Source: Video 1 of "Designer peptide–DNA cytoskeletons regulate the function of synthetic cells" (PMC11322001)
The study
The authors build artificial cytoskeletons from self-assembling dipeptide fibres (Fmoc-FF, called FF), joined in other experiments by DNA crosslinkers, and study their structure and mechanics in bulk and inside cell-sized water-in-oil droplets. There are no living cells.

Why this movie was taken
It supplies images for estimating the bending stiffness of FF fibres. According to the methods, 0.1 wt% FF fibres without DNA crosslinker were assembled in DMSO–water, briefly bath-sonicated to shorten them, stained with thioflavin T (50 µM, green fluorescence, marks the peptide) and placed in 50 wt% sucrose to slow their motion. Imaged fibres were 5–7 µm long. The caption says confocal; the methods describe an inverted fluorescence microscope with a ×100 objective and CCD camera, 2.3 frames per second. Whether the file plays at that rate is unsure. The first and last frames show no clock or scale bar; the coloured emblem at lower left is an overlay, not sample.

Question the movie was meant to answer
How do the position and shape of a single peptide fibre in solution behave over time, and can its contour be followed for a stiffness estimate?

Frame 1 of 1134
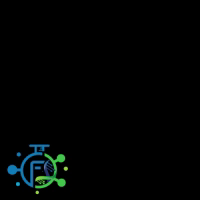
The system is a minimal, non-living counterpart of a cytoskeletal filament: one fibre of the dipeptide Fmoc-FF in viscous solution. In related work, the aromatic Fmoc and phenylalanine groups stack while the peptide backbones hydrogen-bond into β-sheet-like order, so that many small molecules assemble into a long fibre. Thioflavin T is nearly dark when free, but it brightens when held rigidly against such ordered peptide, so its signal should report assembled fibre.

Unlike actin or microtubules in a cell, this fibre has no motors, nucleotide cycle or DNA crosslinks. Collisions with solvent molecules should make it drift, rotate and bend, while its elasticity pulls it back towards its resting shape. The experiment probes that balance: a stiffer fibre makes smaller contour fluctuations at the same temperature and length. Sucrose slows these motions through viscous drag, but at thermal equilibrium it should not change the size of the bends unless it alters the fibre itself.

At this moment no fibre can be identified, because no thioflavin T signal rises above the dark background, even in the close-up. This is probably a lead-in frame, though a fibre that is out of focus or too dim is possible. Position, shape and stiffness therefore cannot yet be judged, and the darkness is not evidence that the peptide is unassembled.

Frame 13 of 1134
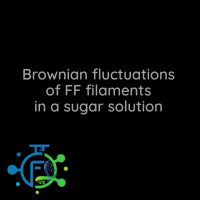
The FF fibres have not yet been shown, so nothing about their behaviour can be read from this interval. Only a title fades in, "Brownian fluctuations of FF filaments in a sugar solution", and no thioflavin T signal appears. This supports the lead-in reading of the opening darkness and makes an out-of-focus or dim fibre an unlikely explanation.

The title states the authors' interpretation, that thermal collisions drive the motion, and the coming images will have to support it. Thermal motion should make a fibre wander and turn without a lasting preferred direction, and its bends should form and relax repeatedly. Steady drift shared by neighbouring fibres would instead suggest flow, while a curve that persists as the fibre moves would probably be built into its resting shape. Only the fluctuations around that shape report bending stiffness.

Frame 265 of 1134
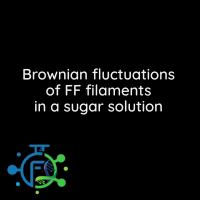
The FF fibres still have not been shown: through frame 265 the movie holds only its title card, with no thioflavin T signal, so the peptide's position, shape and motion remain unknown. The unchanging darkness doesn't mean that the fibres are still or that they have yet to assemble, because they were formed, shortened and stained before imaging.

The long title does affect how later motion should be timed. Nearly a quarter of the file contains no sample images, so frame number can't be read as time the fibres have spent diffusing. Any drift or bend relaxation rate should be counted from the first fibre image, and only if the recorded frame interval is known. The size of the bends at equilibrium, which is what reports stiffness, doesn't depend on that clock, provided enough independent shapes are sampled.

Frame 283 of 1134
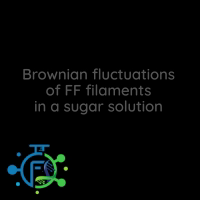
The FF fibres remain unseen: only the title fades over this interval, and no thioflavin T signal emerges behind it, so the peptide's position, shape and motion are still unknown. The dimming belongs to the lettering and says nothing about bleaching, dye release or fibre disassembly.

The sample images probably come next, and they may fade in the same way. If so, a brightness rise shared by the whole field would be editing, whereas real assembly would show as fibres lengthening or appearing one by one, and a fibre drifting into focus would sharpen as it brightened. The fibres were assembled and stained before imaging, so growth isn't expected. Contours should be traced only once the signal is steady, because a dim fibre end could be missed and make the fibre seem shorter than it is.

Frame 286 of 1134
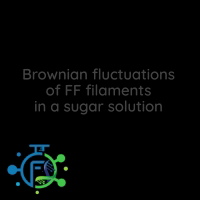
The FF fibres are still not shown. Only the title keeps dimming, and no thioflavin T signal appears behind it, so these three frames add nothing about the fibres' position, shape or stiffness, and don't show that they are absent or at rest.

The smooth fade does suggest that this part of the file was rendered at ordinary video rate, probably much faster than the 2.3 images per second given in the methods. If the fibre images were placed on the same timeline, each camera exposure may be repeated over several file frames. A fibre that seems to pause and then jump could then simply be moving continuously between exposures, and repeated frames wouldn't count as independent shapes when its bending is averaged.

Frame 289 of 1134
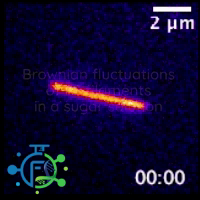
A single, already assembled FF fibre is now in view and almost straight, as expected if its elasticity outweighs thermal bending over this length. By the scale bar it spans about 5 µm, within the range given in the methods. One shape can't give a stiffness, but both ends and the whole contour stand clear of the background, so the fibre can be traced.

The thioflavin T signal is strong along the full length, suggesting continuous ordered peptide lying close to the focal plane. A brighter patch near one end could be extra peptide, such as bundled fibrils, or uneven dye or focus. The apparent width, nearly half a micrometre, is mostly optical blur and doesn't give the true diameter.

The fibre appears at full length in one cut, so this isn't growth, and the fade-in I expected didn't occur. The clock reads 00:00, giving a start for timing its motion; no movement is resolved yet.

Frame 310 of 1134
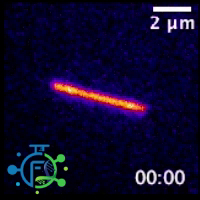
The FF fibre makes its first resolved move, turning by about 2° as a nearly straight rod: one end shifts sideways by roughly 0.1–0.15 µm while the other stays almost in place. Such a pivot is probably a small rotation combined with a small shift of the centre, both expected from solvent collisions. A rough estimate for a 5 µm rod in 50% sucrose allows a few degrees of turning in half a second, so no other force is needed, but one step can't exclude flow or a loosely held end. Any bend is too slight to separate from blur.

The fibre's image is unchanged at first and then switches to a new position, which supports my suspicion that each exposure is held over several file frames. So this interval holds only two independent shapes, within the clock's first second.

The bright thioflavin T patch near the moving end persists. A second patch, faint in the first exposure, strengthens near the other end. Both could be places with more peptide, but the change in strength shows that noise or focus also contributes.

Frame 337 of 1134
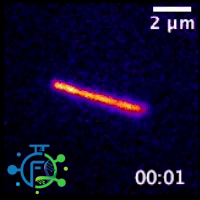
The FF fibre rocks as a nearly straight rod: it turns by about 3° over two exposures, then swings back by roughly 1° in the next. A reversal is what random solvent collisions should produce, and it argues against steady rotation by flow. This time the end that had stayed almost in place does most of the moving, shifting sideways by about 0.15 µm and then back by 0.1 µm, while the end that moved before shifts by less than 0.1 µm. Because the quiet end has changed, neither end looks tethered, although one short exchange can't rule out a loose hold.

The end that is now quieter becomes dimmer and more diffuse, and the bright part of the fibre looks slightly shorter. It is probably tipping out of the focal plane, or moving during exposure, rather than losing peptide. Such tilt foreshortens the contour and could bias a stiffness estimate.

No bend clearly exceeds the blur, so rigid-body motion dominates. The thioflavin T patch near the mobile end now looks like a lasting feature, while the one at the blurred end has faded. Each exposure lasts a dozen file frames, consistent with real-time playback at 2.3 images per second and the clock's first second.

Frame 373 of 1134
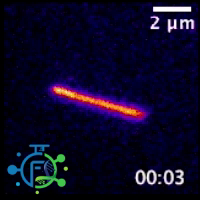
The FF fibre now drifts sideways as a nearly straight rod: both ends move the same way by about 0.25 µm while its angle changes by no more than about 1°. With both ends travelling equally far, a weak tether at either one becomes less likely still. Most of the drift comes in the last two of three resolved steps. Solvent collisions could account for it: for a 5 µm rod in 50% sucrose, I roughly estimate a typical sideways wander of a quarter of a micrometre in just over a second. Two successive steps in one direction can't exclude slow flow, and no neighbouring fibre is available for comparison.

The dim end sharpens and then softens again, supporting reversible tilt or defocus rather than peptide loss. The bright patch also fades and returns in the same place, so it may be a fixed feature whose brightness depends on focus. No bend clearly exceeds the blur.

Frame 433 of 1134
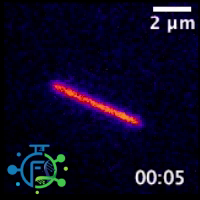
The FF fibre now makes its largest turn so far, swinging by about 8° overall while staying a nearly straight rod. It first turns back by about 2.5°, then rotates the other way by 1.5–3.5° in each of four successive views. The ends move in opposite sideways directions, one about twice as far as the other, as expected when rotation is combined with a small shift of the centre. For my rough 5 µm rod in 50% sucrose, thermal turning of this size in about two seconds is plausible; a run of same-direction turns can also arise by chance, but doesn't exclude weak shear flow.

The projected length stays near 5 µm, so the fibre isn't visibly shortening or tilting strongly. The thioflavin T signal dims along the whole fibre as its outline broadens, suggesting defocus. The outline then sharpens without the brightness returning, so dye bleaching may contribute. The bright patch near one end weakens but can still be detected at the same distance from that end, which keeps a fixed peptide-rich feature possible. No bend clearly exceeds the blur.

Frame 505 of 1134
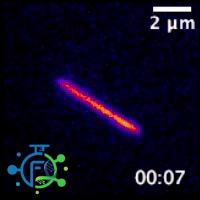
The FF fibre turns by another 8° or so while staying a nearly straight rod, this time pivoting close to its middle: its ends swing about 0.3 µm in opposite directions. Free rotation would look like this, and it makes the tether idea unlikely. The turn is uneven, with small early steps, a jump of about 3°, a near-pause with a possible 1° reversal, then about 4° in the last step. Over roughly 2.5 seconds, my rough estimate for thermal turning is about 10°, so shear flow isn't needed, though it isn't excluded.

Thioflavin T dims and broadens towards one end but stays bright towards the other. Tilt out of focus explains this gradient better than uniform bleaching, and could also account for the slightly shorter visible contour. Peptide loss at the faint end is less likely.

Elasticity still dominates over this length: no bend clearly exceeds the blur, suggesting a persistence length well above 5 µm, but tilt and localisation error limit any estimate.

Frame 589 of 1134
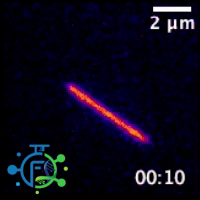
The FF fibre now slides mainly along its own axis, about 0.6 µm in just under three seconds, while turning by only 2–3°. Both ends shift the same way by similar amounts, with less than 0.1 µm of net sideways movement, so the whole rod translates. Theory for slender rods predicts this preference, because drag is roughly half as large lengthwise as sideways. For a 5 µm rod in 50% sucrose I estimate a typical lengthwise wander of 0.4 µm in this time, so solvent collisions suffice. The steps mostly share one direction, however, so slow flow isn't excluded.

Thioflavin T brightens again at the end that had dimmed, becoming more even along the fibre, and the visible length returns to about 5 µm. This supports the fibre levelling back towards the focal plane and argues against peptide loss there; bleaching cannot explain the recovery. No bend clearly exceeds the blur, so sliding adds new positions but little information about stiffness.

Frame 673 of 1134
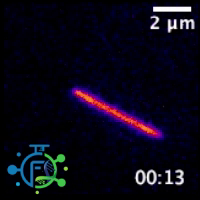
The FF fibre now rotates and moves together: it turns by about 7° while its centre shifts roughly 0.5 µm, and it stays a nearly straight rod. It first turns about 2.5° over two steps with a small lengthwise shift. The fibre then nearly pauses, turning back by less than 1°, before turning another 5–6° over the last three steps; the final step also carries the centre about 0.25 µm, as much sideways as lengthwise. Such uneven motion is expected from random collisions, and my rough thermal estimates for nearly three seconds, about 10° of turning and 0.4 µm of sliding, still suffice. The last shift is large for one step, so a brief flow remains possible.

Thioflavin T blurs slightly at the leading end around the pause and sharpens afterwards, again pointing to reversible defocus. A brighter spot near one end, then near the other, stands out, each where a patch appeared before and at the same distance from its end although the fibre has since turned and travelled. This favours fixed features, perhaps extra peptide, whose visibility changes with focus and noise. The length remains near 5 µm with no resolved bend: the whole rod is moving, while shape fluctuations remain too small to measure by eye.

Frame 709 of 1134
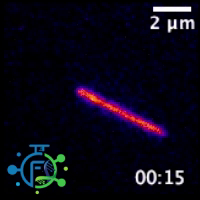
The FF fibre rocks slightly and wanders as a nearly straight rod, with much less motion than in the last interval. Over three resolved steps it tips 1–2° one way, then swings back and slightly past its starting angle, ending about 1° from where it began. Its centre moves only about 0.2 µm, partly lengthwise and partly sideways, mostly in the first and last steps. Quieter stretches between larger moves are expected when solvent collisions add up at random, and the angular reversal argues against steady rotation by shear. The sideways displacement alone still can't exclude weak flow.

A brighter thioflavin T patch just inside one end travels with the fibre through all four exposures, so a local thickening or extra bundled peptide is again possible, though uneven focus remains an alternative. The rest of the fibre dims a little by comparison, probably from slight defocus. Its length stays near 5 µm, and no bend clearly exceeds the blur.

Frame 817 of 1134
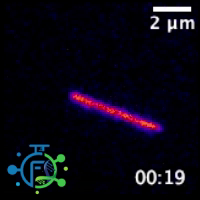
The FF fibre rocks in alternating directions while remaining a nearly straight rod, the clearest sign yet that its rotation is random. Between successive views it wavers by about 1° or less either way, then makes two larger turns of about 4° each, separated by a roughly 2° rebound, for a net turn of about 6° in nearly four seconds. Steady shear would not keep reversing the fibre like this, and solvent collisions are enough for the net turn. The centre shifts only about 0.3 µm, mostly lengthwise, again fitting the easier sliding of a slender rod along its axis.

The thioflavin T patch near one end is visible through the first half of the interval, then blends into a dimmer, more even signal. Its steady place on the moving fibre favours a real local feature, such as extra peptide, that loses contrast as the signal weakens, but focus or noise can't be excluded. Bleaching may contribute to the overall dimming.

Length stays near 5 µm. A hint of curvature in the last exposure is no larger than localisation error, so bending remains unresolved.

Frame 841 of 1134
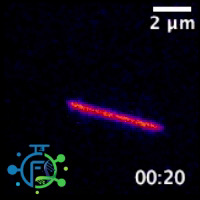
The FF fibre swings about 6° in two similar steps of roughly 3° while staying a nearly straight rod. One end sweeps about 0.4 µm sideways and the other shifts only about 0.1 µm. That need not mean a held end: both ends moved freely earlier, and a random rotation combined with a roughly 0.2 µm shift of the centre would give the same pivot. Solvent collisions are enough for this size of movement in just under a second.

The faint curvature suspected before stays within localisation error, so there is no evidence of a built-in bend. For comparison, actin has a persistence length of roughly 10–20 µm in other work, so a 5 µm actin filament should typically bow by about 0.4 µm at its middle. No bow approaching that is visible here, suggesting that this fibre is considerably stiffer than actin.

The thioflavin T outline narrows in the last exposure, probably through better focus rather than thinning of the fibre.

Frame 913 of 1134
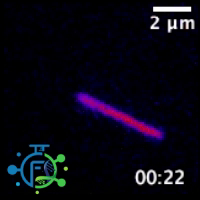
The FF fibre makes its largest net turn of any interval so far, about 11° in roughly 2.6 seconds, pivoting near its middle as its ends swing 0.4–0.5 µm in opposite directions while the whole rod slides about 0.25 µm along its axis. After a slight reversal within tracking error, it turns the same way in five uneven steps of up to about 4°, fastest near the end. Solvent collisions are sufficient, since my estimate for thermal turning over this time is about 10°. Weak shear isn't excluded, but the earlier reversals make steady rotation unlikely.

Thioflavin T dims along the whole fibre, by about a quarter towards one end and half as much elsewhere, with little broadening. The visible length falls by only 0.1–0.2 µm. Bleaching could explain the shared loss, while slight tilt of the dimmer end out of focus is likelier there than peptide loss. Such views could bias contour tracing.

The fibre still shows no clear bow. If typical mid-fibre bows stay below 0.1 µm, its persistence length would be at least a few hundred micrometres, a rough bound rather than a measurement.

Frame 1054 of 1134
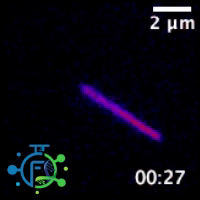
The FF fibre slides along its axis and back again while staying a nearly straight rod. Its centre moves roughly 0.4 µm lengthwise over the first two seconds or so, then returns by a similar distance, ending only about 0.2 µm from its start. This reversal is good evidence that the sliding is random: a steady flow, which I couldn't exclude during the earlier one-way slide, would not carry it back. The fibre also turns by about 8° overall, but not steadily: it turns about 6° in the first second or so, swings back by 3–4° over the next, then turns forward again by about 5–6°. My thermal estimates for five seconds, about 14° and 0.5 µm, are sufficient.

Thioflavin T dims and broadens at one end, which falls to about half the brightness of the other, and then the outline sharpens there and along the rest of the fibre. That supports reversible tilt or defocus. The sharp fibre stays dimmer than before, however, so bleaching probably contributes. The length can be traced near 5 µm if the faint end is included, with a dip of about 5% at most, arguing against peptide loss; a tracing that ignored that end would lose up to a quarter of the contour. No bend clearly exceeds the blur.

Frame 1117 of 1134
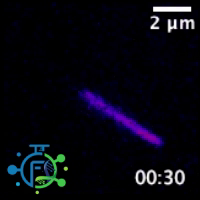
The FF fibre ends the sequence as it began, wandering as a nearly straight rod under what look like random collisions. It tips about 2° one way, swings back and past its starting angle by 3–4° over the next two steps, then eases back by 1–2°, for a net turn of less than 1°. Its centre moves about 0.3 µm, partly lengthwise and partly sideways, which is well within my thermal estimate for about 2.5 seconds.

A dim gap in the thioflavin T signal appears in one view and is gone in the next, so the fibre isn't breaking. In the last two views it dims and turns grainier, most at one end, which suggests tilt or defocus added to bleaching; its length stays near 5 µm.

A slight sag in the last view is no larger than tracing error in such a weak signal. The contour can be followed throughout, but these bends are so small that noise must be subtracted before they give more than a lower bound on stiffness.

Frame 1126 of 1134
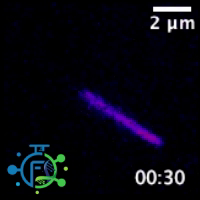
The FF fibre shows no new movement: its angle, outline and grainy thioflavin T pattern are the same throughout, and the clock stays at 00:30. This is one exposure held over several file frames, so the stillness doesn't mean that solvent collisions have stopped, and the slight sag remains a single observation.

The clock has advanced about 30 seconds since the fibre appeared, which fits near-real-time playback. At the stated 2.3 images per second, that gives only about 70 distinct shapes. If the fibre is as stiff as my rough bound, I estimate that its slowest bend relaxes in a few hundredths of a second, so successive exposures should sample independent bends.

That speed also weakens my earlier bound of a few hundred micrometres: if each exposure lasts longer than the relaxation, bends partly average out and the fibre looks stiffer than it is. The exposure time isn't given.

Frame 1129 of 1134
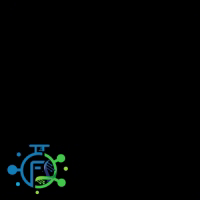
The FF fibre has not dissolved or left the focal plane: the recording simply ends. The fibre holds the same shape and thioflavin T pattern until it vanishes in a single cut, together with the scale bar and clock. Disassembly or bleaching would have dimmed or shortened the fibre while leaving the labels in place, so the darkness says nothing about the peptide.

Over about 30 seconds, one fibre slid, drifted and turned, often reversing direction, without lasting shortening or a clear bend. This fits thermal motion of a stiff rod, although weak flow over short stretches can't be excluded. The contour could be followed, most reliably when the fibre lay level and in focus. The stiffness estimate remains provisional: one fibre seen in about 70 exposures, with bends no larger than tracing error, shows that FF is probably much stiffer than actin, but gives no firm value.

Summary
An FF fibre is many Fmoc-FF molecules packed into one rod. In related work, aromatic stacking and β-sheet-like hydrogen bonding hold the rod together (PMC9505424), and its elasticity resists the bending driven by solvent collisions. After a title card, one preassembled fibre about 5 µm long appears (clock 00:00). From about 3 to 8 s it turns some 16° in total as a rigid rod, slanting at about 33° by 8 s against 13° at the start. From about 8 to 11 s it slides 0.6 µm along its axis, then turns back by about 7° by 14 s. It rocks in alternating directions from about 15 to 19 s, reaches about 15° by 20 s, and turns away again by 11° by 22–23 s. From about 22 to 27 s it slides lengthwise and back. These reversals fit thermal motion, although brief weak flow isn't excluded. Thioflavin T dims and blurs, partly reversibly, but the length stays near 5 µm without lasting shortening or breakage. At 00:30 the recording cuts off, so its disappearance isn't disassembly.

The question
The movie answers this partly. The position clearly fluctuates: the fibre drifts, turns and slides, often reversing (frames 289–1117, especially 709–817 and 913–1054), with typical turns of about 2° between exposures and 6° over 2.6 s. Its shape stays almost straight: the bow at its middle never exceeds about 0.06 µm, near tracing error, where a 5 µm actin filament should typically bow by about 0.4 µm (compare 289, 505 and 841). The contour can be followed throughout, best when the fibre is level and sharp (289, 841) and least reliably when an end fades or the signal is grainy (1000, 1117). This suggests a fibre much stiffer than actin but gives no firm value: there is one fibre, 70 exposures, and exposures that may average out fast bends. Noise-corrected contours from several fibres are needed.

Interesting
First, the fibre turns and wanders less than my rough estimates for a free rod in 50% sucrose (about 6° rather than 10° over 2.6 s), and it mostly stays in focus. Only at about 24–28 s does one end fall to half the brightness of the other, with a length dip of about 5%, which allows a tilt of up to roughly 20°. A nearby wall or shallow chamber may add drag and limit tilt. I am unsure, because fibre thickness and local viscosity are unknown and the authors may have chosen a fibre that stayed in focus. Tracking fibres in three dimensions at different chamber depths would test this.

Second, the fibre moves more easily lengthwise. Its mean squared displacement along its axis is about 1.5 times that across it between successive exposures, and over twice as large after 2.6 s. This probably reflects lower drag along a slender rod, predicted to differ about twofold; the growing ratio could also include slow flow. Confidence is moderate, from one fibre. Comparing many fibres, with tracer beads to exclude flow, would test it.

Third, thioflavin T stays dimmer even after the outline sharpens (913–1054), ending at roughly a quarter of its displayed starting brightness. The background also fades throughout, which defocus of the fibre can't explain, so bleaching is likely, with falling illumination, dye loss or residual defocus possible. Whether light or bound dye alters stiffness is unknown. Varying light dose and dye concentration while measuring brightness and bending, with unstained fibres as controls, would separate these.

